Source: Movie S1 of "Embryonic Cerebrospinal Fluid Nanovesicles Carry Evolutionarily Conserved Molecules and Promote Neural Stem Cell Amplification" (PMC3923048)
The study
The authors collect embryonic cerebrospinal fluid (eCSF) from rodent and human embryos, isolate small vesicles from it, analyse their proteins and microRNAs, and test what the vesicles do to cultured embryonic neural stem cells.

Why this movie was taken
It illustrates the eCSF collection method. It shows one whole e14 embryo, described as still attached to the mother, in a single colour view. The species is not given in the caption; rat is likely (the matching text and figure concern e14–15 rats), but mouse e14 eCSF was also used. No genetic label or drug treatment of the embryo is described. The method uses a pulled glass pipette to inject the tracer dye Fast green, in saline, into the lateral ventricle of the brain; eCSF is then aspirated by manual pressure. The dye is a visible blue-green tracer for the fluid, not a reporter of cell activity. Frame interval, playback speed and scale are not stated.

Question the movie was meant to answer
How is eCSF labelled and collected, and where is the dye seen during the procedure?

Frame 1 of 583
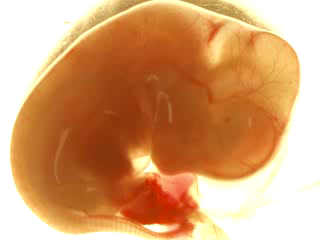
The system is the fluid-filled brain of a living e14 embryo, still attached to its mother. At this age the brain is a set of connected cavities: the paired lateral ventricles of the forebrain open into the third ventricle, which continues through the midbrain into the hindbrain's fourth ventricle. Neural stem cells line these cavities with their apical surfaces in direct contact with eCSF. From other work, this fluid keeps the vesicles expanded under pressure and carries growth factors; the study asks what its nanovesicles add. Fast green injected into a lateral ventricle should mark the fluid space and show where it connects, before the fluid is drawn off.

For now the embryo appears uninjected: no pipette and no dye is visible in the head. The brain vesicles look rounded and distended, with the thin-walled midbrain and hindbrain roof letting light through and the forebrain bulging below, so the cavities are probably intact and full. Branching vessels over the head contain blood, and blood-rich tissue lies at the belly near the umbilical attachment, beside the segmented tail. The dark mass in the trunk is probably the blood-forming liver. A still frame cannot show whether blood is flowing.

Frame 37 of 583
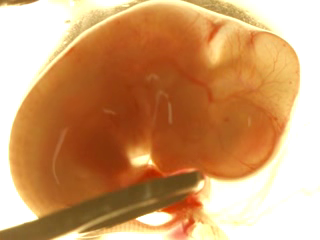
The brain's fluid compartment is still undisturbed; what is being handled is the embryo's attachment. An instrument, probably one arm of a forceps, comes in beneath the belly and overlies the blood-rich tissue near the umbilical attachment. As it advances, this soft tissue is pushed toward the face and the clear gap between trunk and head narrows. The head and trunk barely shift, so the tissue gives way while the body stays put. This is probably the operator steadying the embryo or moving cord and membranes before injection, and not a movement by the embryo.

Pressing here matters because the umbilical vessels carry blood to and from the placenta, so compression could slow that exchange. Nothing shows that it has: vessels over the midbrain and forebrain still contain blood, though this does not establish flow. The brain vesicles keep their rounded shape, with no sign of fluid loss, and no Fast green or pipette is visible in the head.

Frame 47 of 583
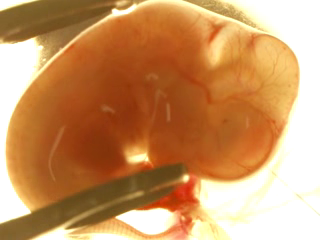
The embryo is now being held for injection, and its brain fluid still looks undisturbed. A second metal arm comes in along the back while the first stays across the belly, so the two bracket the trunk; this favours steadying over simply moving the cord. The whole body shifts only slightly and keeps its curvature, as expected if the embryo is moved passively.

As the belly-side arm draws back from the face, a smooth, blood-filled band briefly arches over its tip, running from the belly toward the tissue below. This is probably the umbilical cord. The arm then crosses over it, and the band is no longer visible above the tip. The cord still contains blood, but whether flow continues cannot be judged.

A fine, straight line appears beside the forebrain, probably the pulled glass pipette approaching the lateral ventricle. The forebrain wall shows no dent or collapse and no Fast green is visible, so there is no evidence yet of puncture or injection.

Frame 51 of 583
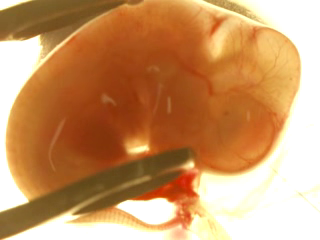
The embryo is pushed along passively as the belly-side arm presses a little further against it, and the brain's fluid compartment stays intact. Trunk, head, tail and blood-rich cord tissue all shift together toward the back, while the arm moves slightly farther than they do and covers the small red nub at the belly wall. The soft belly surface is therefore probably taking some of the load, with the rest carrying the body along. The embryo keeps its curvature, so nothing suggests a muscle-driven movement.

The midbrain and forebrain remain rounded and their surface vessels still contain blood, as expected if little of this force reaches the ventricles. Blood also remains in the tissue beneath the arm, though cord flow cannot be judged.

The fine line beside the forebrain becomes fainter and does not advance toward it, so my earlier reading of it as the pipette is less secure; it could be a membrane edge or a background mark. No puncture or Fast green is visible.

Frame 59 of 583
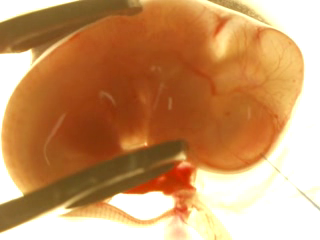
The pipette reaches the forebrain, but nothing shows that the ventricle has been entered. The fine line extends until its tip meets or just overlaps the front of the forebrain, which is the route expected toward a lateral ventricle. This restores my first reading of it as the pipette and makes a membrane edge unlikely. The forebrain wall neither dents nor sags, and no Fast green appears inside. The tip may be touching the skin, lying above or below it in this flat projection, or have entered only slightly.

Meanwhile the forceps arms tighten around the trunk. Its rump end moves away from the head while the head shifts slightly the other way, mostly at the end of the interval, so the soft, nearly incompressible body is probably being squeezed and lengthened passively. The midbrain and forebrain keep their rounded outlines and blood remains in their vessels, as expected if the brain fluid is still sealed in.

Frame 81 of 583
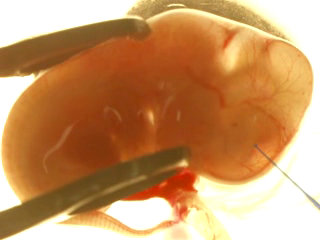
The pipette tip is now probably pressing into the forebrain wall from outside, without dye having visibly spread through a ventricle. As the tip comes to lie well within the forebrain outline, a pale, bright crescent opens between it and the front edge and grows toward the end of the interval, with fine surface vessels showing through it. This is what a dimple would look like, with soft skin and the thin wall behind it pushed inward and bending the light. It suggests the wall is resisting and has not yet been pierced.

The shaft now looks blue-green, probably because it is filled with Fast green, and a small dark spot sits at its tip. That could be dye in the glass or a tiny leak at the contact. Dye released into open fluid should spread beyond a point, so delivery probably has not begun.

Meanwhile the back-side forceps arm presses toward the belly, mostly late in the interval, and the head is pushed away from the rump, continuing the passive lengthening of the trunk. Apart from the dimple, the forebrain and midbrain stay rounded, so no substantial fluid loss is evident.

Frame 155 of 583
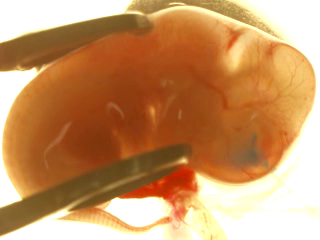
Fast green has now entered the forebrain and spread as a cloud, most likely in the eCSF of a lateral ventricle. The dimple under the pipette first relaxes and the visible end of the glass falls back toward the front of the forebrain, as expected if the wall springs back over a tip that has pierced it. Dye then appears deeper than the last visible part of the shaft. It builds a dense pool, and a fainter cloud reaches the midbrain border, too quickly for diffusion through solid tissue, so injected fluid is probably carrying it.

The flow then seems to reverse. The shaft clears from the embryo end outward, leaving a last green stretch in the wider glass before that clears too. A pipette emptying into the brain should clear from the wide end first, so clear fluid is probably being drawn up behind the dye. Over the same steps the cloud near the midbrain border fades and the stain shrinks to a pool with a narrow streak. Early aspiration fits both changes, although dilution into eCSF or movement deeper could add to the fading.

No dye is evident in the midbrain or hindbrain beyond that border, and the forebrain stays rounded, so no major fluid loss is apparent.

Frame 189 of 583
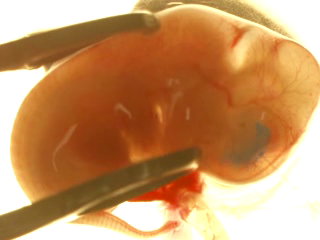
Fast green now fills a broader, more continuous crescent in the forebrain, most likely because the head rolls and the pipette is pushed in again. For most of the interval the dye stays as a narrow streak above a pool, with only small changes; the stained area then grows by about half in the last few frames as streak and pool merge. In the same frames the forebrain vessels shift relative to the head outline, showing the ventricle more face-on. A pale, bright band with fine surface vessels opens at the front edge, much like the dimple before the first entry, so the glass is probably indenting the wall again. Stirring, or a fresh pulse of dye, may contribute.

The dye has a fairly defined border and leaves an unstained rim, probably the ventricular wall and overlying tissue, which favours a fluid cavity over dye soaking into tissue. The renewed breadth suggests that much of the dye remained in the head after any early drawing back.

The shaft is now clear and hard to see, but a faint line still runs from the puncture across the surrounding membranes, so the pipette probably stays in place. No dye is evident in the midbrain or hindbrain, or leaking outside. The forebrain stays rounded while forceps and embryo shift together, passively.

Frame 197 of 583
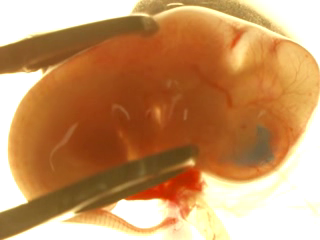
The pipette probably enters the forebrain a second time, and Fast green is redistributed inside what is most likely the lateral ventricle. The pale crease at the front edge first deepens, with a small, denser patch of dye brightening beside it, as expected where glass presses the wall inward and thins the tissue over the stained fluid. The crease then disappears in a single step and the rim becomes rounded again, much as the first dimple relaxed. From then on dye fills that corner, so the upper wedge and lower pool join more broadly there, while the end toward the face stays faint. The fluid is probably being pushed or stirred by the tip, or drawn toward it.

The patch beside the crease could instead be dye near the first puncture, or a small leak under the skin. The fine surface vessels at that corner shift and look puckered, so a small roll of the head also explains part of the change, and the amount of dye cannot be judged from its area. The forebrain stays rounded, and neither a clear loss of dye nor dye in the midbrain is evident.

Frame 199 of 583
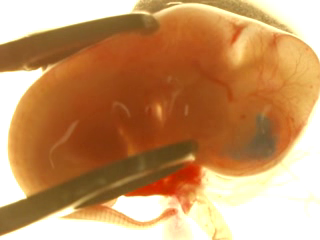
Fast green stays in the forebrain, probably the lateral ventricle, and most of its change in shape comes from the head being moved, all in the last step of this interval. The forebrain and the vessels at its border with the midbrain shift toward the back of the head, while the midbrain's outer wall barely moves. The head is therefore probably rolling or being gently pressed, not simply sliding. The dye's upper wedge narrows and reaches slightly nearer the midbrain, a little beyond the shift of the forebrain itself, so some fluid may also have been pushed along the cavity.

The puckered patch at the front edge smooths out and shrinks as the skin shifts. That favours local pressing there and weakens my suggestion of a leak under the skin, which should persist. The belly-side forceps arm moves with the forebrain, so the motion looks passive. The dye is not clearly reduced, and the forebrain stays rounded, so aspiration is still not evident.

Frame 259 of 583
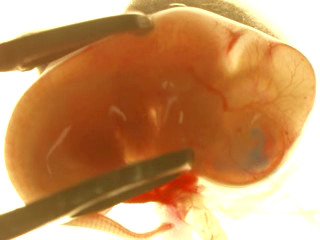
The operator is now probably drawing dye-stained eCSF out of the lateral ventricle, the clearest evidence of collection so far. Fast green first gathers into a broad, dense patch against the front wall, nearest the puncture. Early on, a small dark speck emerges where the pipette leaves the head and travels outward along its line, as expected if fluid is moving up the glass, although it could be a particle sliding along the outside. The patch then shrinks by more than half, mostly between about frames 226 and 242, and afterwards holds as a thin, curved remnant with a few faint pools. This loss is much larger than the small passive shift of the embryo, so a roll of the head alone is unlikely to explain it. The plateau suggests that suction stopped, or that the tip could no longer reach the remaining dye.

As the dye clears, the blood-rich patch at the front of the cavity shows again, as strongly as before the dye covered it, so it is probably vessels and not a new bleed. Curved lines appear inside the forebrain outline, perhaps the ventricular wall folding inward as fluid leaves. The outer forebrain stays rounded, so any collapse is partial or internal.

A faint line still joins the puncture to the clear pipette, so the glass is in place throughout. Fluid is not seen collecting in it, and drainage into the third or opposite ventricle remains possible, but no dye is evident in the midbrain, hindbrain or outside the head.

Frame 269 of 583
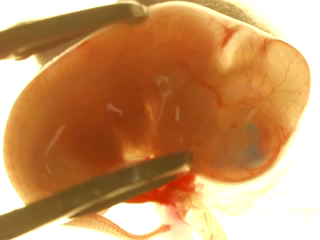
The pipette is withdrawn and the grip on the trunk begins to ease, so fluid collection has ended. Until late in the interval a faint line still joins the puncture to the clear glass, and the forebrain wall is drawn out slightly toward it. The line then vanishes in one step and the front of the forebrain rounds again, as expected when the glass pulls free. No plume of dye escapes at the puncture, so the hole probably closes well in this soft wall, or little pressure remains to drive fluid out.

In the same steps the back-side forceps arm lifts away. The trunk bulges after it, and the head draws back toward the rump, which barely moves. This slightly reverses the earlier lengthening, as expected of soft, nearly incompressible tissue when a squeeze is released. The skin beside the arm shows a finely rippled edge, probably slack skin or a membrane that had been pressed flat. At the belly wall a small red nub reappears beside the other arm.

The Fast green remnant and faint pools travel with the forebrain and keep nearly the same shape and strength, so this leftover dye was probably in fluid the pipette did not reach. The forebrain and midbrain stay rounded, and no new dye is evident beyond the forebrain.

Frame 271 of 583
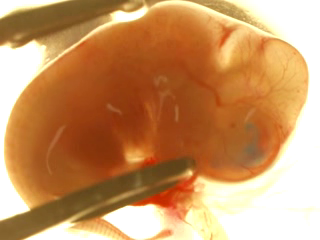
The trunk is now largely freed from the squeeze and keeps recoiling passively, while the dye left in the forebrain stays put. The forceps arms part, mostly in the first step: the back-side arm clears the back and the belly-side arm drops slightly. Rump and head then edge toward each other as the body shortens, continuing the reversal of the earlier lengthening. A shallow dent remains in the back where the arm pressed, so the soft tissue has not fully sprung back. The fine ripples along the skin beside it smooth out as the trunk rounds, which favours slack skin over a separate membrane.

More of the red nub at the belly wall shows, probably because the arm has uncovered it; fresh bleeding or vessels refilling after compression cannot be excluded.

The Fast green remnant moves with the forebrain without clearly shrinking, as expected now that the pipette is out. The forebrain and midbrain stay rounded, so neither the open puncture nor the easing grip causes evident fluid loss.

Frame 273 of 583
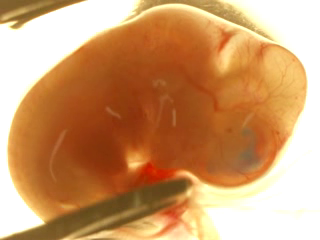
The embryo's trunk completes most of its passive recoil once the squeeze is gone. As the back-side arm lifts clear and the belly-side arm drops, the rump and head draw slightly closer and the dent in the back nearly flattens, so the soft tissue was deformed elastically rather than lastingly. Almost all of this happens in the first step, and the shape then holds, as expected if little stored strain remains. The pale gap beside the liver narrows and its fan of light dims, probably as the trunk thickens and its organs settle together.

Blood-rich tissue is now exposed between the belly wall and the arm. The arm drops farther than the body and uncovers tissue that probably continues beneath it to the cord, which makes fresh bleeding less likely as the reason the nub enlarged, though some refilling of vessels remains possible.

The Fast green remnant travels with the rounded forebrain without clear loss, so the puncture is not visibly leaking.

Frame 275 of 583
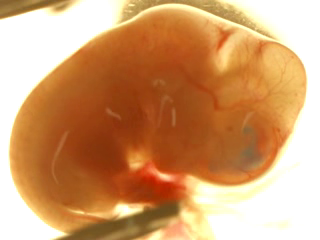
The embryo's blood-rich umbilical root is released from the forceps and now appears as a thick stalk joining the belly wall. In the first step the belly-side arm drops clear and uncovers this broad mass, which then holds its shape. Its continuity with the belly, and the lack of any red cloud spreading into the clear surroundings, support uncovered cord tissue over fresh bleeding. Its bulk could be cord vessels packed with blood, perhaps with a loop of gut; in rodents of this age the midgut normally bulges into the cord. Release should relieve any compression of the umbilical vessels, but blood flow cannot be judged.

The rump edges slightly further toward the head while the head barely moves, a small remainder of the passive recoil. The Fast green remnant keeps its shape and strength in the rounded forebrain, so neither leakage through the puncture nor drainage to other cavities is evident as the operator takes the forceps away.

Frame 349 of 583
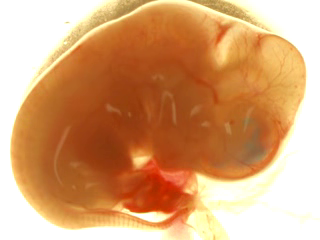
With the forceps gone, the embryo slowly settles and the stained fluid left in its forebrain starts to spread. The Fast green patch grows steadily, to about a third more area by the end, mainly toward the front wall of the cavity, where it begins to veil the blood-rich patch. No pipette is in place, so this is not injection. Slow mixing, return of displaced dye as the squeezed ventricle re-expands, or a gradual change of viewing angle could each contribute. It is far slower than the spread during injection, so the embryo has no strong flow of its own; in rodents, the motile cilia that stir ventricular fluid mature around birth. The midbrain and hindbrain show no evident dye, and the forebrain stays rounded, so the puncture is not leaking noticeably.

The head rises more than the rump, and the movement slows with time. This is probably soft tissue creeping back after the squeeze.

The belly-side arm leaves early, exposing the whole umbilical root: a lobed, blood-filled mass under a translucent sheath that narrows to a stalk, with the segmented tail curving beneath. This shape fits the normal midgut bulge with cord vessels. The mass does not grow, but the pale pocket of sheath beside the face turns redder, perhaps as blood refills compressed vessels or seeps into the sheath. Heartbeat and cord flow cannot be judged.

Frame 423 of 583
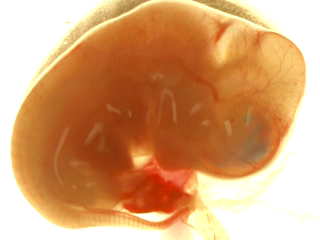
The stained fluid left in the forebrain keeps spreading slowly while the embryo rests, so dye is still being redistributed although nothing drives it visibly. The Fast green patch gains roughly a tenth in area, again mostly toward the front wall, and veils more of the blood-rich patch there. Slow mixing would explain this: a small dye molecule needs many minutes to diffuse about a millimetre, and longer if it binds eCSF proteins. The front of the forebrain also moves very slightly outward relative to the midbrain vessels, so gentle re-expansion of the ventricle or a small roll of the head could contribute. No dye is evident in the midbrain or hindbrain.

The head rises very slightly while the rump nearly stays put, less than before, as expected of passive creep that is running down. No twitch is visible, as expected at this age, since in rats spontaneous movements generally begin a day or two later. The forebrain stays rounded. The blood-filled umbilical root neither swells nor pales, and the sheath pocket beside it, which had reddened, now holds nearly steady, which weighs against continued bleeding. Circulation still cannot be judged.

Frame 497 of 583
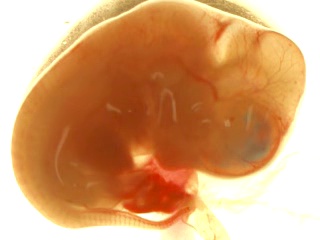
The remaining stained eCSF spreads a little further, again by roughly a tenth in area, while the rest of the embryo stays essentially unchanged. The Fast green pool and the streak above it keep their places in the forebrain but blend into a more diffuse patch, and no dye is evident in the midbrain or hindbrain. The spread continues at a similar or slightly lower pace with the head almost still and the forebrain outline steady, which makes slow mixing within the cavity more likely than a changing view, though small changes in depth remain possible. Blood-rich tissue at the front of the cavity keeps its size. If it came from a small bleed at the puncture, that bleed is not visibly growing; vessels remain more likely.

The forebrain holds its rounded outline, so any leak through the puncture must be small, although the wall's own stiffness could also hide some fluid loss. The umbilical root neither swells nor pales. The liver region looks darker late on mainly because surface glare fades over the flank, so this is not evidence of blood filling it. Neither heartbeat nor blood flow can be judged.

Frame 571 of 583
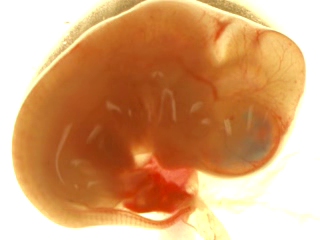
The labelled fluid left behind in the forebrain continues to spread, although collection has ended. The Fast green patch gains about a sixth in area, more toward the end, and reaches further along the front wall around the blood-rich patch. The surface glare also changes late, so part of the last increase could be optical, but the growth began well before that and continues the earlier trend. Slow mixing, or stained fluid returning as the ventricle re-expands, would explain it.

Still no dye is evident in the midbrain or hindbrain. The openings between these cavities should be patent at this age, so the stain's confinement probably reflects weak flow and slow diffusion rather than a sealed ventricle, though dye too dilute or too deep to see could have passed.

The forebrain remains rounded and the umbilical root keeps its size, again arguing against a substantial leak or continuing bleed. Late glare returns over the liver without any change in its outline, supporting the view that its earlier darkening was optical. No twitch is visible, and circulation cannot be judged.

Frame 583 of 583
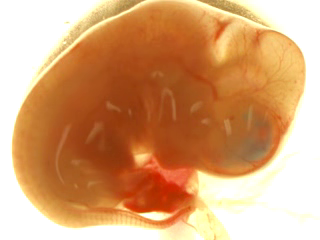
The embryo and its leftover stained eCSF do not visibly change over this short final interval, so no sudden flow, leak or renewed collection follows. The Fast green patch keeps the broad, diffuse form it has reached by slow spreading, in a forebrain that is still rounded; too few frames remain to tell whether spreading has stopped. The blood-rich spot at the front of the cavity and the umbilical root also keep their size, giving no sign of continuing bleeding.

Over the whole movie, visible dye stayed within the forebrain, most likely in a lateral ventricle. It spread quickly around injection, retreated during probable aspiration, and then, once the pipette and forceps had gone, slowly broadened again to nearly twice its area. The fast phases match handling, which supports pipette-driven flow over strong flow of the embryo's own. The slow phase points to mixing or to return of displaced fluid. The remnant suggests incomplete collection, though neither the volume withdrawn nor dye too faint or deep to see can be judged. Heartbeat and circulation remain unresolved.

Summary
Connected brain cavities hold eCSF against the neural stem cells lining them. Times are frame numbers, since the interval is unstated. At frame 1 the embryo's brain vesicles are rounded and undyed. Forceps then squeeze and lengthen the trunk, and by frame 81 a dye-filled pipette dimples the forebrain wall. The dimple relaxes by frame 90, probably as the glass pierces the wall. From about frame 98 Fast green spreads quickly, most likely in a lateral ventricle. Between frames 126 and 138 the shaft clears from the embryo end outward and the stain shrinks, so fluid is probably drawn back. The wall is dimpled again, with probable re-entry near frame 195, and the dye fills a broad patch at the front. The patch shrinks by more than half between about frames 226 and 242, probably through aspiration, then holds. The pipette leaves at frame 267 and the grip is released by frame 275, when the trunk recoils passively.

The embryo then rests, but the remaining dye slowly broadens: its stained area grows about 1.8-fold between frames 283 and 583, with no comparable change in the midbrain or face. Slow mixing or return of displaced fluid is likely, with a changed viewing angle possible. The outer forebrain stays rounded. Heartbeat and blood flow cannot be judged.

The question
The movie answers this mostly. Labelling is clear: a glass pipette reaches the forebrain (frames 59–90), and Fast green then appears there and fills a bordered patch, as expected of ventricular fluid. Dye is seen only in the forebrain, including faint pools toward the face and, briefly, a faint cloud at the midbrain border.

Collection is well supported but indirect. The pipette stays in place, clear and faint, until frame 266, while the dye retreats. The outward clearing of the shaft (126–138) and a speck moving outward along the pipette (about 204–213) both fit fluid being drawn up. However, stained fluid is not seen accumulating in the glass, so drainage or dilution remains possible. Dye left after withdrawal suggests incomplete collection. The flat view cannot prove which cavity holds the dye, or show the volume or purity of the fluid.

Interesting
1. The residual dye broadens steadily after the pipette is gone. The ventricle may be re-expanding with neighbouring stained fluid, or dye may be mixing or staining the wall. I am fairly sure of the broadening, but not its cause. Timed imaging with size-graded fluorescent dextrans and ventricular volume measurements could separate these.

2. A red patch lies at the front of the cavity. It is faint at frame 1, clear before any dye at frame 93, hidden by the dense dye around frame 217 and equally strong again at 259. That favours existing vessels, perhaps choroid plexus, which in the mouse forms from about E11.5 and is largely complete by E14.5 [PMC8097212], over a bleed at the puncture. I am moderately confident that it is not a new bleed, but not of its identity. Sections, plus haemoglobin measurement in the collected eCSF, would test this; blood would also bring in outside vesicles and microRNAs.

3. No dye is evident in the midbrain despite expected open connections. Weak flow, dilution or narrow passages could explain this. I am moderately sure of the absence of visible dye, but unsure of the cause. Light-sheet imaging of fluorescent tracer at controlled injection pressure could test it.

